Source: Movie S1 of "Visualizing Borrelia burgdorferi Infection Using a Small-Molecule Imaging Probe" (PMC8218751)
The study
The authors test HS-198, a fluorescent small molecule derived from inhibitors of the heat shock protein Hsp90, as a candidate imaging probe for HtpG, the bacterial homologue of Hsp90, in B. burgdorferi, the Lyme disease spirochete. They examine it on purified proteins, cultured bacteria and tissues of infected mice.

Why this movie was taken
It belongs to the culture experiments. Live B. burgdorferi (the cultures in the paper are strain B31; the strain is not restated for this movie) were incubated with HS-198 overnight and filmed by fluorescence microscopy. It is a single greyscale panel showing only the Cy5 channel, so brightness reports HS-198 signal; there is no DNA, membrane or antibody marker. The paper does not identify the individual structures seen in this field. The HS-198 concentration for this movie, the frame interval and the total duration are not stated, and no clock is printed. Scale bar 2 µm.

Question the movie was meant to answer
What do the shape and movement of live B. burgdorferi look like after overnight incubation with HS-198?

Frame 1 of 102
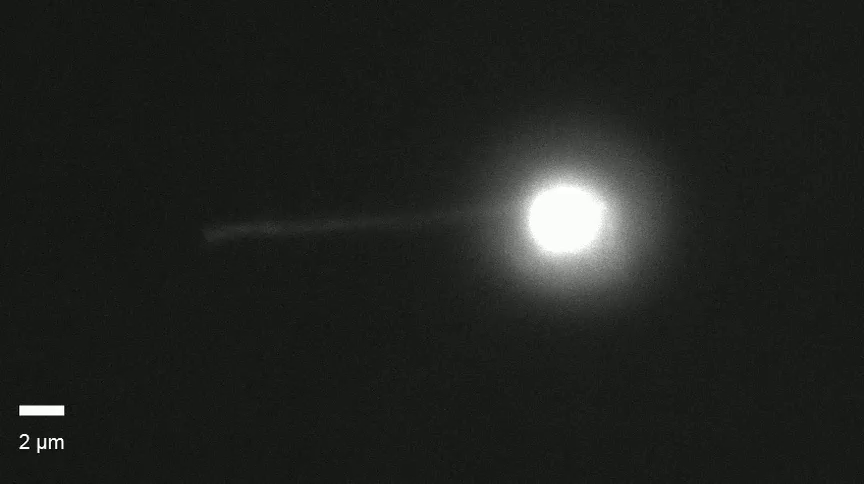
The system is a live Borrelia burgdorferi culture loaded overnight with HS-198, a fluorescent Hsp90-inhibitor derivative meant to bind HtpG, the bacterium's cytoplasmic chaperone. To reach it, the probe must cross both the outer and inner membranes. From other work, a healthy spirochete is a flexible cell about 10–20 µm long and 0.2–0.3 µm wide. Bundles of flagella anchored near each pole run through the periplasm, wrapping the cell cylinder. Their rotation bends the cell into travelling flat waves that drive swimming. The movie asks whether shape and motility persist with the probe on board.

Here a thin, weakly labelled filament extends roughly 12 µm before merging into the glare of an intensely labelled round body. Its length fits one spirochete, but it looks nearly straight, with no clear flat wave. The round body's saturated core is about 3 µm across, probably exaggerated by overexposure and blur. It could be a membrane bleb or round-body form of the same cell, a clump of bacteria or debris, or a probe aggregate the cell has touched. The contrast shows that HS-198 is very unevenly distributed, but does not by itself show more HtpG in the sphere. One frame cannot reveal motility or whether the two are physically joined.

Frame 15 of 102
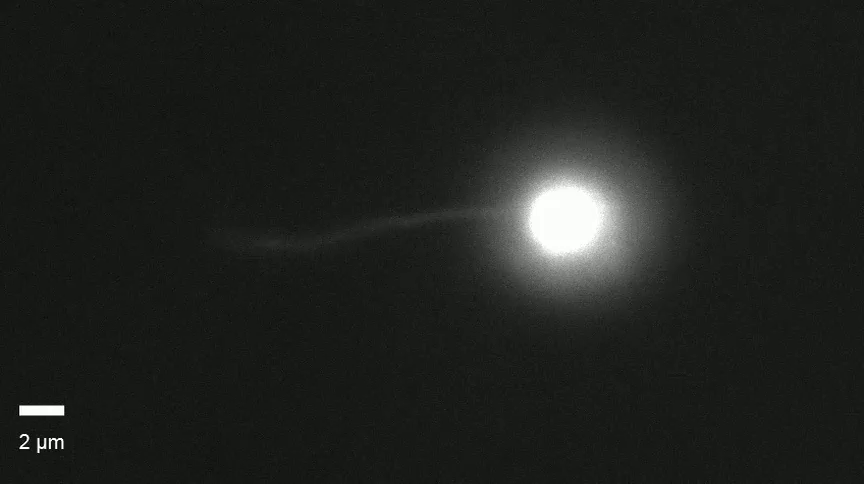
The filament is flexible and mobile but makes no headway. It stays nearly straight at first, then its outer half bows sideways by roughly 0.6 µm, giving a shallow S that spans most of its length. The free tip dims while the stretch nearest the round body sharpens, most simply because the filament tilts through focus, not because HS-198 moves along it.

The round body stays put and the filament's near end hardly shifts, so the two are probably attached, or the near end is held beside the body; glare still hides any junction. In other work, swimming *B. burgdorferi* show flat waves about 3 µm long. This single, much longer bend is not that pattern, so it is weak evidence for flagellar rotation. A tethered cell with feeble or intermittent motor activity could bend this way, but so could a passive one pushed by thermal motion or fluid flow. Repeated, directional waves would favour active motors.

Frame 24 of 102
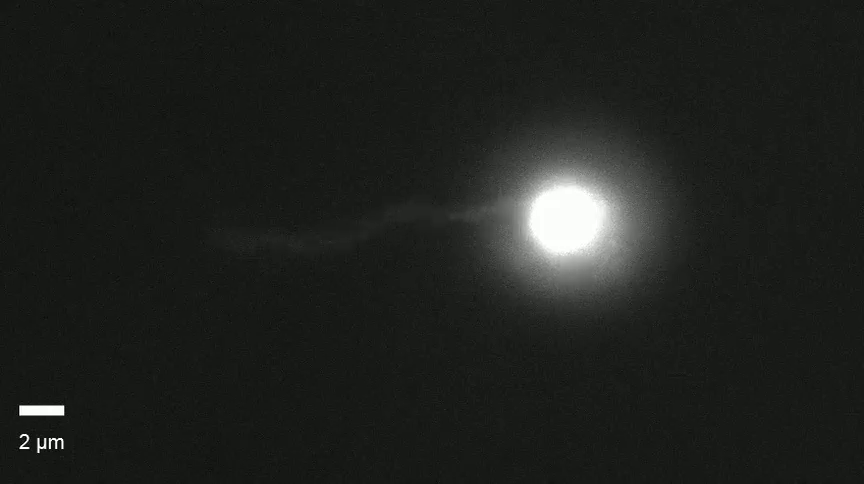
The spirochete's inner half rises into a low crest while its outer half keeps its trough, so bending on a shorter scale than the earlier shallow S is likely but poorly recorded. The near end first levels off beside the round body. Late in the interval, a stretch about 5 µm from the body's edge lies roughly 0.4 µm to the side of where it began. Only patches of the image along the cell are renewed, while the background stays frozen. The kink that appears beside the body at mid-interval is made of such coarse patches, so its sharpness says nothing about the cell.

Flagella flexing the cell cylinder could raise such a crest, and thermal bending of a stiff cell falls off steeply at short lengths, but local flow remains possible. Roll could also do it: *B. burgdorferi* has a nearly flat waveform, known to be imposed by its periplasmic flagella, so a wavy cell looks straight edge-on and undulating face-on.

The crest stays in roughly the same place once it appears, so no travelling wave is established. The free tip makes no headway and the round body stays put, and the small shift of the filament's near end would fit a loose or flexible attachment.

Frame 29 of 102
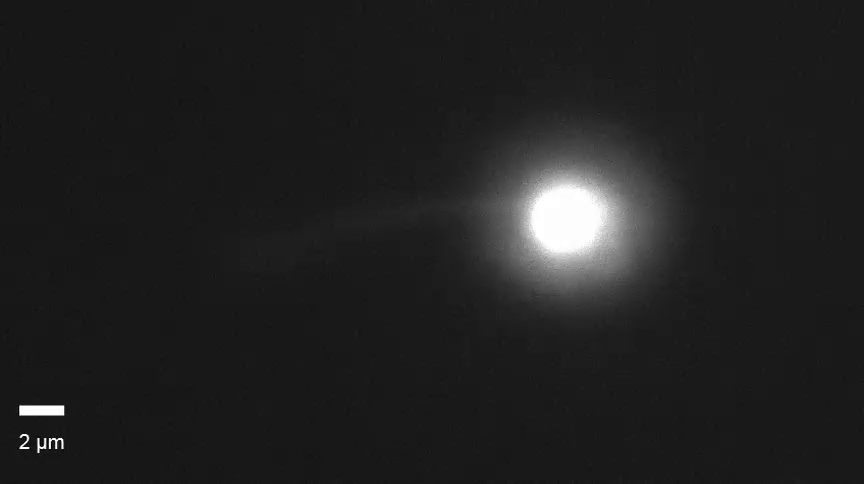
The spirochete has lost its S-shape and now forms one shallow arc, blurred toward its free end. It seems to hold its crest and trough unchanged for most of this interval, then both are gone within a single frame. The stretch where the trough lay is about 0.5 µm higher, and the outermost part about 0.5 µm lower, so the cell now slopes steadily away from the round body. The whole background changes in that same frame, so the pause is probably a held image of this dim cell and neither it nor the snap gives a real speed.

A change in overall bend is plausible, and thermal motion, flow, roll or weak motor activity could each produce it. So long and gentle a curve is no evidence for flagellar torque.

The free end is fainter and its last micrometre or so is lost, probably tilted out of focus rather than retracted. The round body neither moves nor changes size appreciably, consistent with a fixed anchor, and no travelling wave or swimming is visible.

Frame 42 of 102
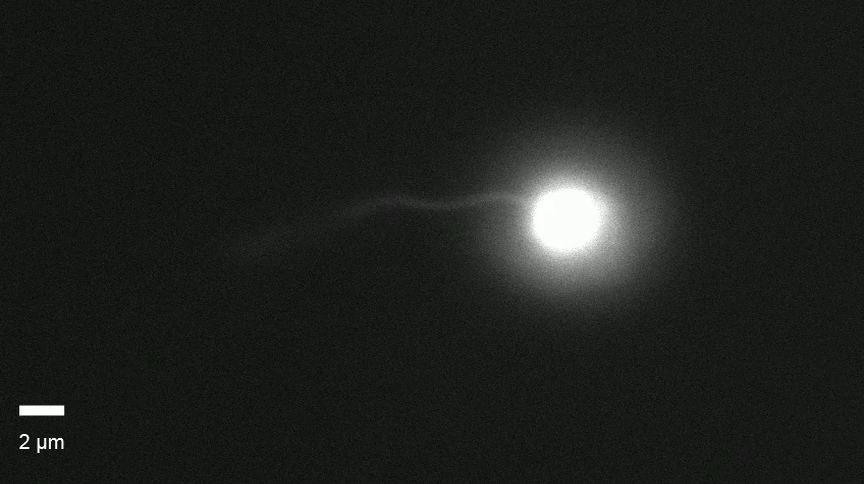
The spirochete's inner half is now thrown into a clear wave, the best sign so far that its periplasmic flagella may be bending the cell. The filament changes only modestly at first. It is almost straight shortly before the end, then shows two crests with a trough between them, about 4.5 µm apart and 0.4 µm deep. Unlike the coarse crest at frame 24, these come with a freshly updated background and hold for two successive images, so they are unlikely to be leftover image.

In other work, optical-tweezers measurements found the *B. burgdorferi* cell body and its flagella stiff enough to shape each other (PMC7225975), so thermal bending this tight is unlikely. Roll could turn an edge-on wave face-on, and flow remains possible. The spacing is longer than the usual 3 µm or so, and the outer half stays straighter and blurred. With one clear wave shape, propagation is still unproven.

The near end now curves visibly to the round body's edge, strengthening the case for contact, though not for a shared membrane. The body and free tip make no net progress, so any motor activity is not producing swimming.

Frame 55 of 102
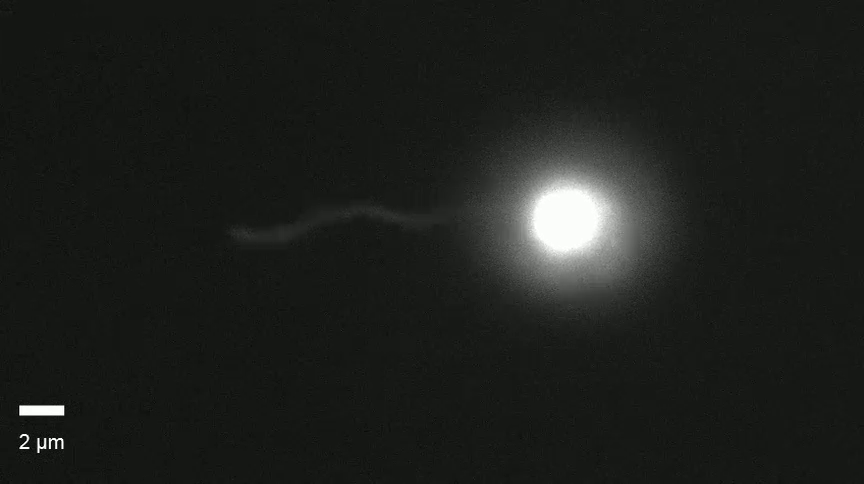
The spirochete now sends one bend outward along its length, the best evidence so far for active flagellar motors. The inner wave gives way to one tall crest, about 0.4 µm higher than before, as the outer half comes into focus. The crest then shifts roughly 2 µm toward the free end, flattening into a shoulder, while the tip curls into a hook about 1.8 µm below it. These steps fall in successive fully renewed images, so they are not leftover image. As the hook forms, the tip region smears over about 0.5 µm in one image, so it probably moved during the exposure, unless two exposures were merged.

The advance stops there. The hook relaxes while a new trough forms nearer the round body, now in coarse patches. Crest and trough lie nearly 3 µm apart; as half a wave, that implies a wavelength near 5–6 µm, well above the usual 3 µm or so.

One bend over 2 µm is not steady propagation, and roll or flow remains possible. Waves running outward would push the cell toward the body. In other work, a cell whose two flagellar bundles turn the same way cannot swim (PMC7225975); that could also fit.

The near end has faded into the glare, probably by tilting, so contact is no longer visible. Neither the tip nor the body advances.

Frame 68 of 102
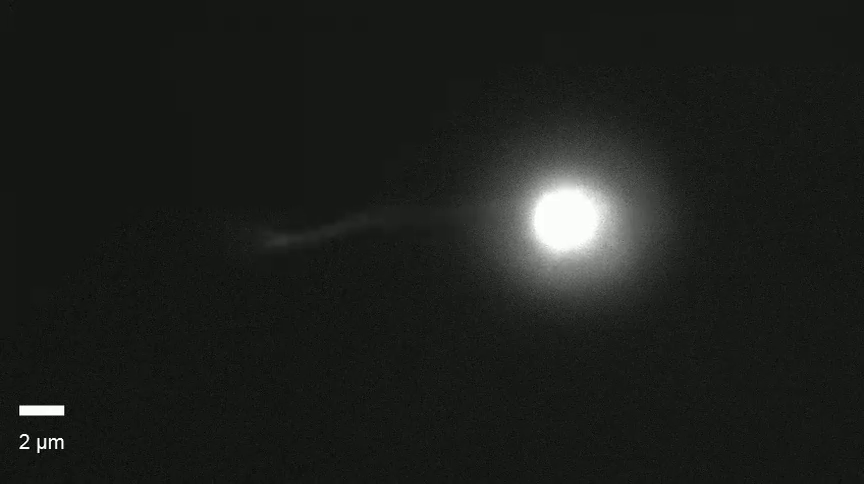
The spirochete relaxes instead of sending its wave onward, so any flagellar drive is intermittent at best. In one renewed image early in the interval the trough nearest the round body is shallower, the crest is lower and lies 1.5–2 µm closer to the body, and the outer half has become a nearly straight, blurred slope. The outward-travelling bend seen before frame 55 is therefore not followed by another in the same direction. Later, a shallow trough appears in the outer half and is largely gone at the end, but it is drawn in coarse patches, which makes its shape and speed unreliable.

The cell's elasticity would straighten it if flagellar torque fell or the two bundles' forces balanced. Roll toward an edge-on view could look the same, and passive bending or flow remains possible for these long curves.

The sharp part of the filament stops about 1.5 µm short of its earlier tip, but a faint remnant continues beyond it. Tilt out of focus or an image not fully renewed there explains this better than retraction. A dim stretch leads back into the glare, compatible with continued tethering. The round body stays fixed, and nothing shows swimming.

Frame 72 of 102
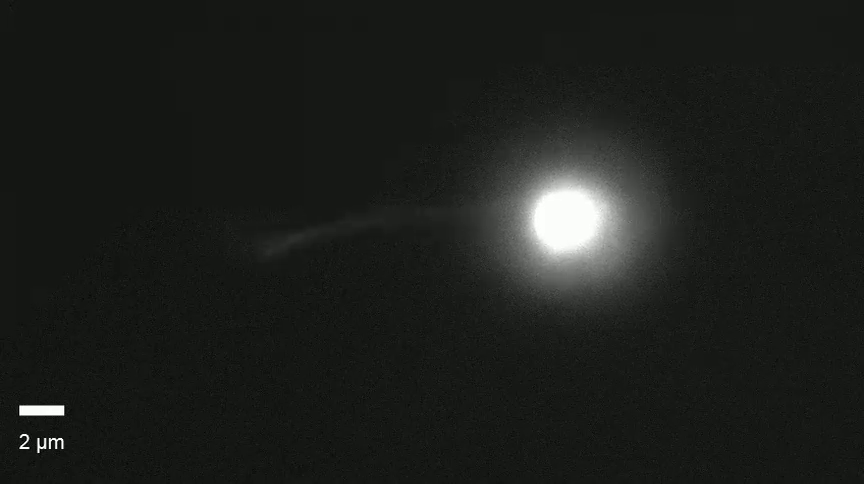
The spirochete changes little, apart from its outer end swinging sideways. The slight upturn near the tip disappears and the tip drops about 0.5 µm, mostly in the first half of the interval, leaving the outer half as a straight slope. The inner half is recorded only as coarse patches, so whether its bends have merged into one arc, or a low crest remains there, cannot be told.

A swing of this size takes far less force than the short waves at frames 42 and 55, so it needs no motor torque. Elastic recoil with the flagella idle or their forces balanced would suffice, as would gentle flow swinging a loosely held cell, or a roll toward edge-on. The inner stretch is traceable into the glare, which fits continued tethering.

The round body's core stays fixed and its halo changes only slightly, which is no evidence of HS-198 redistribution. No wave travels along the cell and it does not swim.

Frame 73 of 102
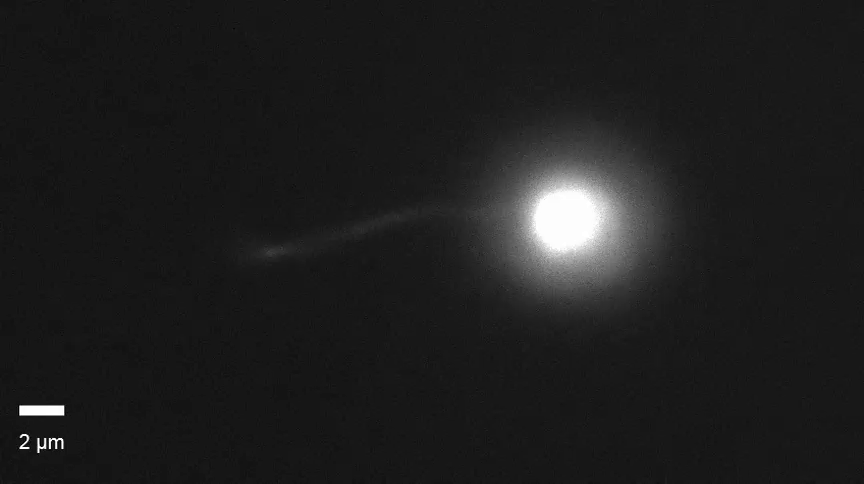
The spirochete is in a gentle S: it crests about 4 µm from the round body's edge, slopes nearly straight through its middle, then levels off towards the free end. The whole background refreshes in this same frame, so the difference from frame 72 has built up over an unknown number of frames and the step gives no true speed.

This long, shallow bend still needs little force. Weak flagellar torque could hold it, but so could elastic recoil, flow or roll.

The free end can be followed roughly 1 µm farther out, supporting tilt through focus or incomplete image renewal over retraction for its earlier shortening. A brighter spot just behind the tip probably marks a stretch in focus or pointing along the line of sight; local HS-198 enrichment is possible but untested. The near end again leads into the glare of the unmoved round body, consistent with tethering, and no swimming is visible.

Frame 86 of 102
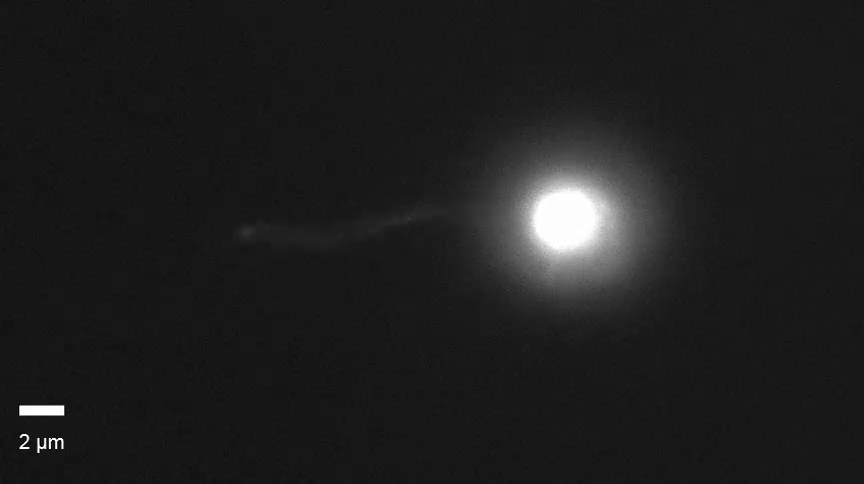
The spirochete keeps flexing without swimming, and no bend is seen to run one way along it. The cell first straightens until its inner half forms a plain slope into the round body's glare, with no crest outside it. The free tip then turns up, leaving a broad trough 2–4 µm behind it, and the inner crest reappears near its old place. Crest and trough lie about 6 µm apart, a gentle bend that flow, thermal motion or roll could produce as easily as flagellar torque. Steady flagellar rotation should drive successive bends along the cell in one direction, and nothing like that appears. The image is renewed only in patches throughout, so neither the timing nor an apparent return of the crest can tell us how the motors behave.

The brighter spot blurs, then reappears about 1 µm farther out, at the visible tip. That favours focus or tilt over a fixed patch enriched in HS-198. The round body stays put and the inner stretch still leads into its glare, consistent with continued tethering.

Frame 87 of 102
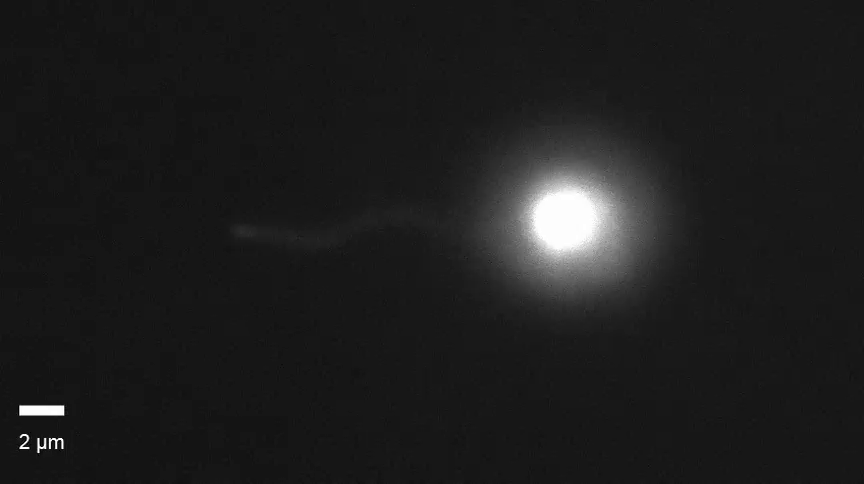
The spirochete is in a full S, so it is still flexing rather than settling straight. The crest lies 2–2.5 µm farther from the round body than at frame 86, about 3.5 µm from an almost unmoved trough. The inner stretch now slopes down toward the glare, roughly 1 µm to the side of its former path. The whole background refreshes in this frame, so the change has built up over an unknown number of frames and gives no speed or wave direction.

The tighter bend would fit modest flagellar torque, but flow or roll could also produce it. With the trough and free tip nearly fixed, a wave is not travelling along the whole cell.

The changed approach to the stationary round body suggests a flexible attachment, although the junction remains hidden. The bright tip survives the refresh, so focus and local HS-198 enrichment both remain possible.

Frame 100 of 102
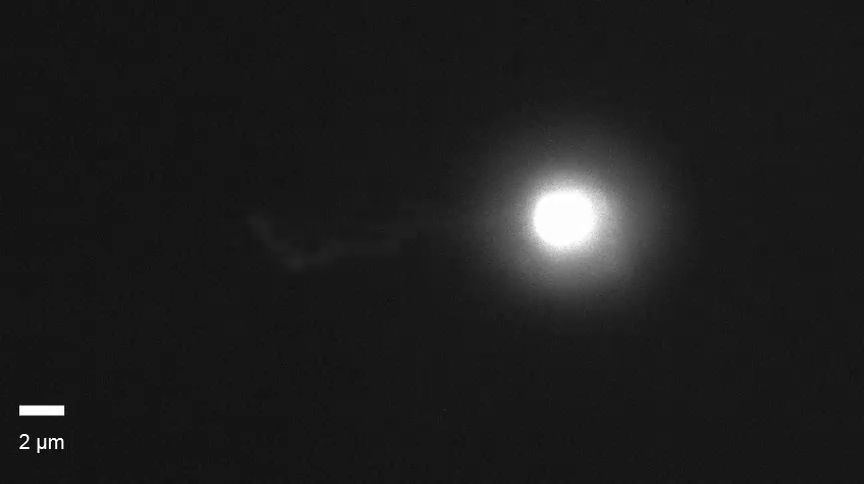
The spirochete's free end flexes strongly again, suggesting active bending as it last did before frame 55. The trough behind the tip first moves about 1–1.5 µm outward while the tip turns up into a tight hook by mid-interval. A bend running toward the pole is what periplasmic flagellar rotation could produce, and thermal motion alone is unlikely to curl a cell of known *B. burgdorferi* stiffness so tightly. But the advance does not continue. The trough then broadens, falls back toward its starting place and drops almost 1 µm sideways, while the inner crest flattens into a slope. Flow, or roll exposing a flat bend, could explain this later phase. The cell is renewed only in patches here, so its stepped outline and the exact sequence are uncertain.

The bright tip fades as the end reorients, favouring focus or tilt over fixed HS-198 enrichment. The inner stretch still leads toward the unmoved round body, consistent with tethering; no swimming follows.

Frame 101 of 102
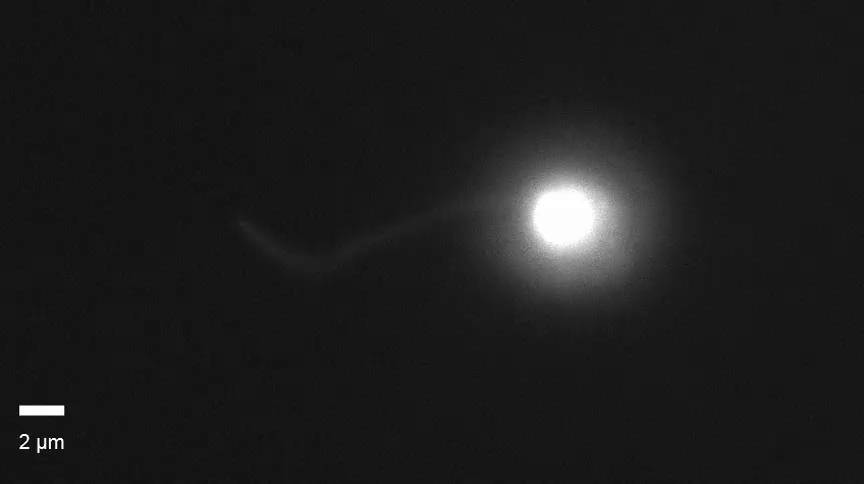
The spirochete's strong bend near its free end is real: it survives a full image refresh, now as one smooth curve. Nearly 2 µm deep on the tip side, it turns the cell through roughly 60–65° over a few micrometres. Given the stiffness measured for *B. burgdorferi*, thermal motion is an unlikely cause. Flagellar torque could hold it, but so could the flat bend that resting flagella impose, turned face-on by roll, or flow.

The trough lies about 0.8 µm nearer the round body than in the patchy frame 100 image, and at almost the same distance as in the last fully renewed one, frame 87. Between those two reliable images the bend has deepened by about 1 µm in place, with no net travel toward the pole. The step itself gives no speed or direction.

The inner stretch is now a continuous, gently arched line into the glare of the unmoved round body, strengthening the case for tethering, although the junction stays hidden. The tip reaches about 0.5 µm farther out, which is no sign of swimming.

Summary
The system is a live *Borrelia burgdorferi* culture carrying HS-198, a probe designed to bind the chaperone HtpG. A thin, dim filament, probably one spirochete, leads into the glare of an intensely labelled round body of unknown identity. In other work, rotating periplasmic flagella bend such cells into travelling flat waves.

The filament starts nearly straight, with about 12 µm visible outside the glare (frame 1), bends into a shallow S (frame 15), then forms a shallow arc (frame 29). Its inner half is wavy by frame 42. Between frames 43 and 51 one crest moves about 2 µm toward the free end, which curls into a hook. The cell flattens by frame 58, forms a gentle S (frames 73–87), and ends with a strong bend of 60–65° behind the tip (frame 101). Apart from that single short advance no wave clearly travels along it, and it never swims, while the round body stays almost fixed. Tethering with weak or intermittent flagellar torque fits best, but flow or roll could contribute. Frame numbers are the only clock. Much of the movie renews only patches of the cell, so the shapes at frames 1–8, 15, 41–51, 58, 73, 87 and 101 are the reliable ones, and speeds are not.

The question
The movie answers partly. For shape, it shows a slender, flexible filament of spirochete-like length, without a regular flat wave, apparently attached to a bright round body (frames 1, 42 and 101). Where waves appear they are longer than the usual 3 µm or so. For movement, it shows repeated bending without swimming: frames 42–51 and 101 give the best evidence of strong bends, while frames 1 and 58 show flatter states. The crest advancing between frames 43 and 51 is the strongest hint of working flagellar motors, but one advance does not establish them. It cannot show whether HS-198 alters shape or motility, since there is no unlabelled control and only one filament is seen. The junction stays hidden.

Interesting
1. The round body far outshines the filament. It could be a round-body form or bleb of the same cell, both known in stressed *B. burgdorferi* (PMC5387694), a bacterial clump, or a probe aggregate. I am confident of the contrast, not of its cause. Membrane and DNA stains, electron microscopy, an inactive fluorescent analogue and an HtpG-deficient strain would separate these.

2. The round body dims steadily. Its saturated core narrows from about 3.0 µm (frame 1) to 2.5 µm (frame 101) while its near halo falls by about a fifth. Core and halo shrinking together favour loss of signal over defocus, which should widen the halo. Photobleaching is the likeliest cause; probe loss or true shrinkage are possible. The filament shows no matching steady fall, but focus changes dominate its brightness. Unsaturated exposures at varied light doses, alongside a membrane marker, would test this.

3. The filament flexes without swimming. In other work, *B. burgdorferi* tethered to platelets still shuttled rapidly back and forth (PMC2237901), whereas this cell makes no such excursion. A firmer attachment, opposed flagellar bundles or weakened motors could explain this; an effect of HS-198 is only speculation. Fast dark-field imaging of treated and untreated free cells, with a non-motile *flaB* mutant as passive control, would help.

